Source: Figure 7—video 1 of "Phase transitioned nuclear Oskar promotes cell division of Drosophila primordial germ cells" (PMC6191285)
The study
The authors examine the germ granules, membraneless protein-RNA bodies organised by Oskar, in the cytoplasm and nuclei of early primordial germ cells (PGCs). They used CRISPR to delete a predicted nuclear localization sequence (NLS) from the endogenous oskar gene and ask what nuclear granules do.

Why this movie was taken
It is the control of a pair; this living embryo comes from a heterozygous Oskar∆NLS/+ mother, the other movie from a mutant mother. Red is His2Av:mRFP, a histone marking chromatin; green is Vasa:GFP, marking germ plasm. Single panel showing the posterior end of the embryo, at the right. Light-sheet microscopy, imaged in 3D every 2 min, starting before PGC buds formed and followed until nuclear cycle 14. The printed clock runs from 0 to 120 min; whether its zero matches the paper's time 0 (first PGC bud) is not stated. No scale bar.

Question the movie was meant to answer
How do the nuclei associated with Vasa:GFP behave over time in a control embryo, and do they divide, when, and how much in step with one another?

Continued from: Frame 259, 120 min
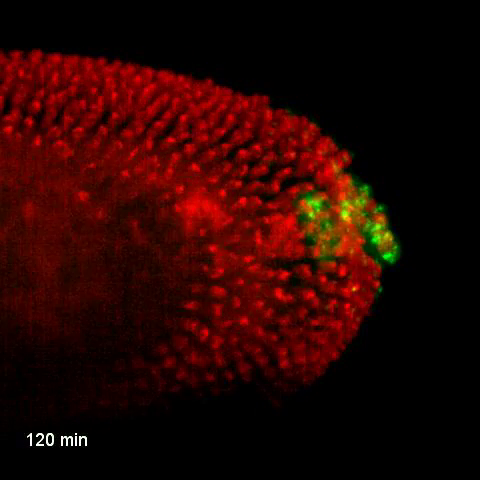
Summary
Oskar-organised germ granules wait at the posterior cortex until nuclei arrive, collect them and pass them to daughters. At 0 min, Vasa forms a cortical cap; by 14 min it has been stretched into a mesh, probably by actomyosin. Nuclei capture it into rings at 24–28 min, probably through centrosomal microtubules. The first resolved mitosis (30–32 min) partitions Vasa between spindle poles before chromosomes separate, while the surface starts to bud. Vasa-associated nuclei divide again, with the soma, by 42 min. At the next somatic mitosis (50–54 min) the outermost Vasa-rich nuclei stay diffuse, then hold compact chromatin at 58–62 min while the soma is in interphase. Vasa-rich nuclei form a raised cluster at the pole, while Vasa fades from flank nuclei. Somatic nuclei divide once more by 70–72 min; intervals of about 10, 12 and 16–18 min suggest mitoses 10–13. The soma then enters a long interphase, and its nuclei elongate by 102–110 min, implying cellularization. The primordial germ cells (PGCs) stay outside it, with no clear division after a possible one at 74 min. By 112–120 min part of the cluster moves toward mid-embryo, farther than the soma around it, probably through early tissue movement.

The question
Largely answered. Vasa-associated nuclei do divide. Two rounds are clear and in step with the soma at 2-min sampling: condensed chromatin at 30 min and separated daughters at 32 min, then the same at 40 and 42 min. Synchrony then breaks down. At 52 min the soma and many nuclei with less Vasa or lying deeper are condensed while the outermost PGC nuclei are not; at 58–60 min outer PGCs hold compact chromatin about twice as bright as the interphase soma, with one spot becoming two at 62 min. At 68–70 min the soma condenses while outer PGC nuclei remain broad and dim. PGCs therefore probably divide individually at this stage, in line with other work in which new PGCs leave the cell cycle while the soma divides synchronously (PMC9812407). From 80 to 120 min no PGC division is evident, which fits quiescence. Overlap prevents following single cells, so final PGC number and divisions per cell remain unresolved, and the effect of the NLS deletion needs the paired movie.

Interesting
1. The cap recoils around each early mitosis (28–32, 42, 54 min) and stretches in between (42–46 min, and weakly at 34–38 min); earlier stretches (0–6, 8–14 min) precede any visible division. Cell-cycle-controlled cortical tension could set how many nuclei reach germ plasm. The repeat is fairly secure, the mechanism only probable. Test: image myosin with Vasa, and inhibit Rho kinase before nuclei arrive.

2. Nuclei with small Vasa crescents stay under a smooth flank surface, while Vasa-rich ones join the raised cluster (58 min), and flank Vasa later fades relative to the cluster. A granule threshold may govern PGC formation, or position alone may decide. Moderate confidence in the pattern, low in a threshold. Test: track Vasa per nucleus with a membrane marker, varying *oskar* dose.

3. At 66 min, somatic nuclei a short way ahead of the germ plasm condense before those beside it and before those nearer mid-embryo. Mitotic waves known to start at the poles (PMC3616919) explain the mid-embryo lag but not the one beside the germ plasm, which may slow the local cycle. Low confidence from one embryo. Test: compare a Cdk1 sensor in embryos without germ plasm and with Oskar misplaced anteriorly.

